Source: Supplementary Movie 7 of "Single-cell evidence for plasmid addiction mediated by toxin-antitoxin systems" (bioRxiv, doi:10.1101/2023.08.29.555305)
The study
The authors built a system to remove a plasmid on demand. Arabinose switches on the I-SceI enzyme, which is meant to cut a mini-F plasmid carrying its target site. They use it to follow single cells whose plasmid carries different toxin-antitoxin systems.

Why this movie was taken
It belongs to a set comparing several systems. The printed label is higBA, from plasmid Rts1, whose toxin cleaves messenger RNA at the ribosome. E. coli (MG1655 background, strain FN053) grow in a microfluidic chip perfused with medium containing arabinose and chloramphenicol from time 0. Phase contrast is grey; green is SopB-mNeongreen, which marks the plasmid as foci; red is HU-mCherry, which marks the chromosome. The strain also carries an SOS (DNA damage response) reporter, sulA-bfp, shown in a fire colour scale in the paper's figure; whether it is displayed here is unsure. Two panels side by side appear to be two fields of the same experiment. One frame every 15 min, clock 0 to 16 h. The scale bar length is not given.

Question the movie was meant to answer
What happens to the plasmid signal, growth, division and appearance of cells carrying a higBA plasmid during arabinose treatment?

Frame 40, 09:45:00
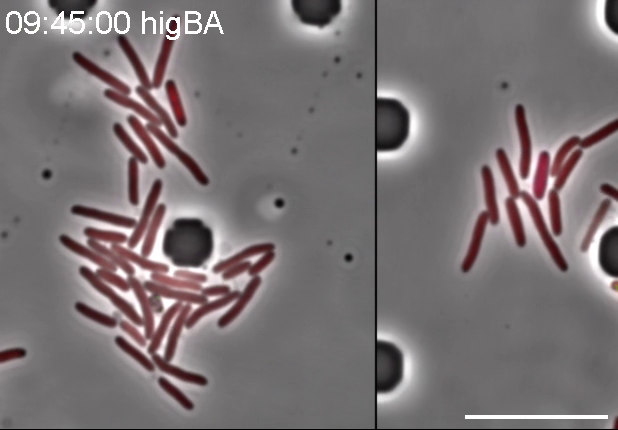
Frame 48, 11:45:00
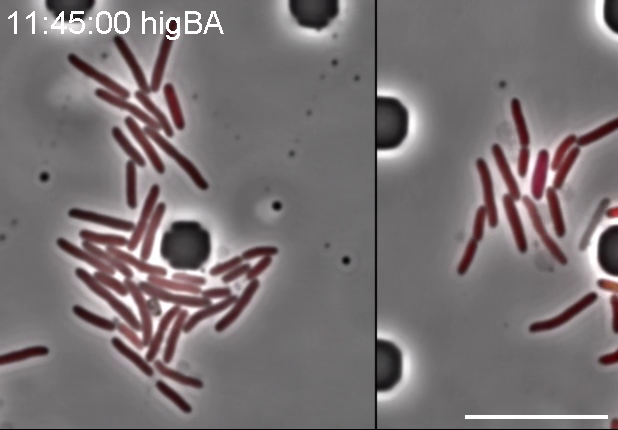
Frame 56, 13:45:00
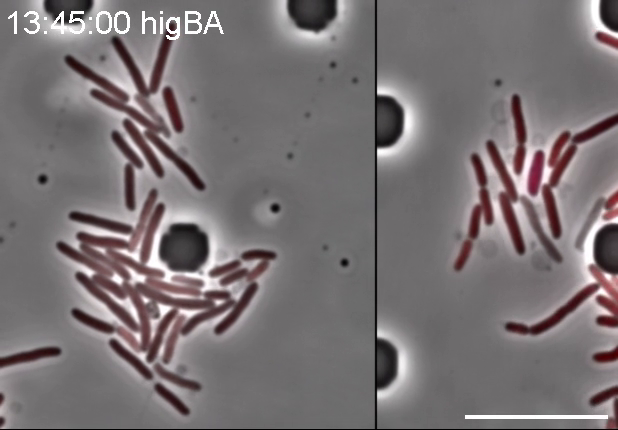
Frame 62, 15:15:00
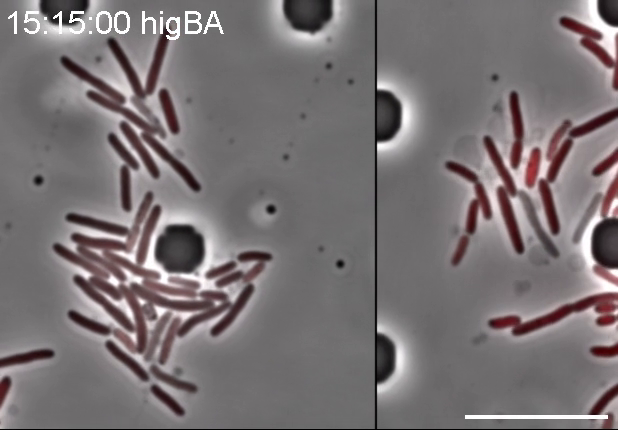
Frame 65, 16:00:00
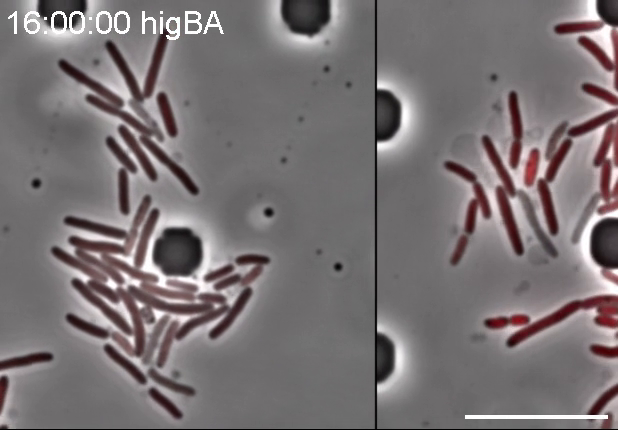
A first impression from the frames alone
A cycling lineage appears among arrested higBA cells, with one very unequal division and a short daughter that divides again. Seen: the rod enters by 10:30, lengthens, and divides at about one to four by 13:30. The short daughter then nearly doubles and divides by 16:00, and both products contain HU. The long daughter also splits around 14:45. Residents nearby are near arrest or leaking. Inference: the off-centre septum may release one nucleoid-sized cell from a recovering filament, giving cells that regain normal size. Alternatively, this lineage was never poisoned (no HigB release, higB mutation, uncut plasmid, or cured long before). Its history off field is unseen.

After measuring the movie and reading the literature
A slow rod speeds up and divides again
Among nearly arrested bacteria that lost a toxin-antitoxin plasmid, one slowly growing long rod that drifted into view sped up about 13 hours after arabinose was added and pinched off a short cell that doubled in length and divided, which may be late recovery, although whether it was ever poisoned was not seen.

What cannot be told comes first. This rod's history before 10:30 lies off field, its plasmid loss was not seen, its genes were not sequenced, and other rods at the right edge were not measured. Recovery from HigB poisoning is therefore an inference from one lineage.

Cells that lose a higBA plasmid keep the HigB toxin without fresh antitoxin. Most residents here are almost static after about 10 h: 18 tracks have a median elongation of 0.008/h, with an error of about 0.06/h. One rod behaves differently. It is absent at 10:15 and complete at 10:30, so it drifted in. It has no detectable SopB signal, although a green cell nearby is easily detected. It elongates at 0.127/h for over two hours, a rate reached by 0 of 17 non-edge residents but only about a quarter of empty-vector colony growth (0.54/h, by area and earlier). Near 12:45 it rises to 0.21-0.22/h, at three thresholds and in area. At 13:15 a septum cuts off 22% of the length; the long daughter then constricts near its middle. The short daughter doubles to about 43 px and divides by 16:00.

The observation is confirmed. The first reader's refuting test was normal growth throughout; the visible part is slow and then faster, so recovery gains some support. Several findings pull the other way. The rod's entry length is within the residents' range. Its late reddening also occurs in a resident that does not divide, so it does not show HU refilling. Other rods at the right edge enter and at least one appears to divide, which would fit a surviving minority or a local change in conditions. The authors already report slow division after higBA loss.

The unequal cut needs no new mechanism. One ccdAB filament does likewise, and uropathogenic filaments mostly divide first away from midcell, place rings near quarter positions, and release short cells that divide again.

The source gives slow higBA division, 1.7% survival and a division curve ending at 8 h after loss; Figure 5 shows the other field. Its published version calls such death irreversible. Supplementary Figure 5 could not be viewed. What is left is modest: one candidate of late escape after higBA loss. Tracking the uncropped field back to SopB loss, measuring the edge rods and sequencing late growers would decide.

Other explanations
1. Ordinary slow division of a still-intoxicated higBA segregant, about 0.2. For: paper text and the rising Fig 5D curve; entry length like residents. Against: the rate rises 1.7-fold and is above all 17 non-edge residents.
2. Never-poisoned or genetic escaper (higB mutant, cell cured earlier, no toxin release), about 0.12. For: plasmid-negative and growing; 1.7% survive on plates. Against: 0.127/h is about a quarter of the empty-vector colony rate for over 2 h. A late mutation is not excluded.
3. Local change after drifting (perfusion, crowding), about 0.12. For: new position, isolated, other right-edge rods growing; their rates are untested. Against: over 2 h of steady slow growth at the new site before the change.
4. Uncut plasmid, about 0.03. Against: no SopB signal beside a detectable green cell.
5. Measurement artefact, about 0.03. Against: same break at three thresholds and in area; tips inside the mask to about frame 58; stable background.

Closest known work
Nearest for the division pattern: PMC9233674 (opened). E. coli filaments revert by pinching off short rods; about 75% of first divisions are away from midcell; rings near 1/4, 1/2, 3/4; pinched-off cells divide again and normalise. Differs: uropathogenic strain, no toxin-antitoxin loss.
Nearest for the system: PMC10899753 (opened), published form of the source: single-cell resumption after ccd loss, slow higBA division, 1.7% higBA survivors. Differs: no single-cell higBA recovery in the passages read.
PMC8265657 (opened): overexpressed IncC HigB elongates E. coli; recovery not described in passages read.
PMC8705531 (opened): E. coli resumes growth after HipA arrest in culture; says this was not seen for some other toxins.
PMC11429247 and PMC8764555: abstract openings only, higBA addiction and persister resuscitation.
Left as new: one candidate of late speed-up and division in a higBA lineage.

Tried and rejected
Linking the rod to the pillar rod in frame 42: length agrees, area does not. Colour-mask area in killing movies as late growth measure: falls as red dims. Major-axis lengths in frames 61-65: merge neighbours or the two-cell chain, for example 49.7 px at 16:00; bounding box used. Late red rise as HU refilling: rejected, since the magenta resident rises too and BFP may contribute. Its colour change near frame 61 is unexplained; my earlier 'display switch' label was not tested. Dedicated searches on filament division placement gave only PMC9233674 as a close match.

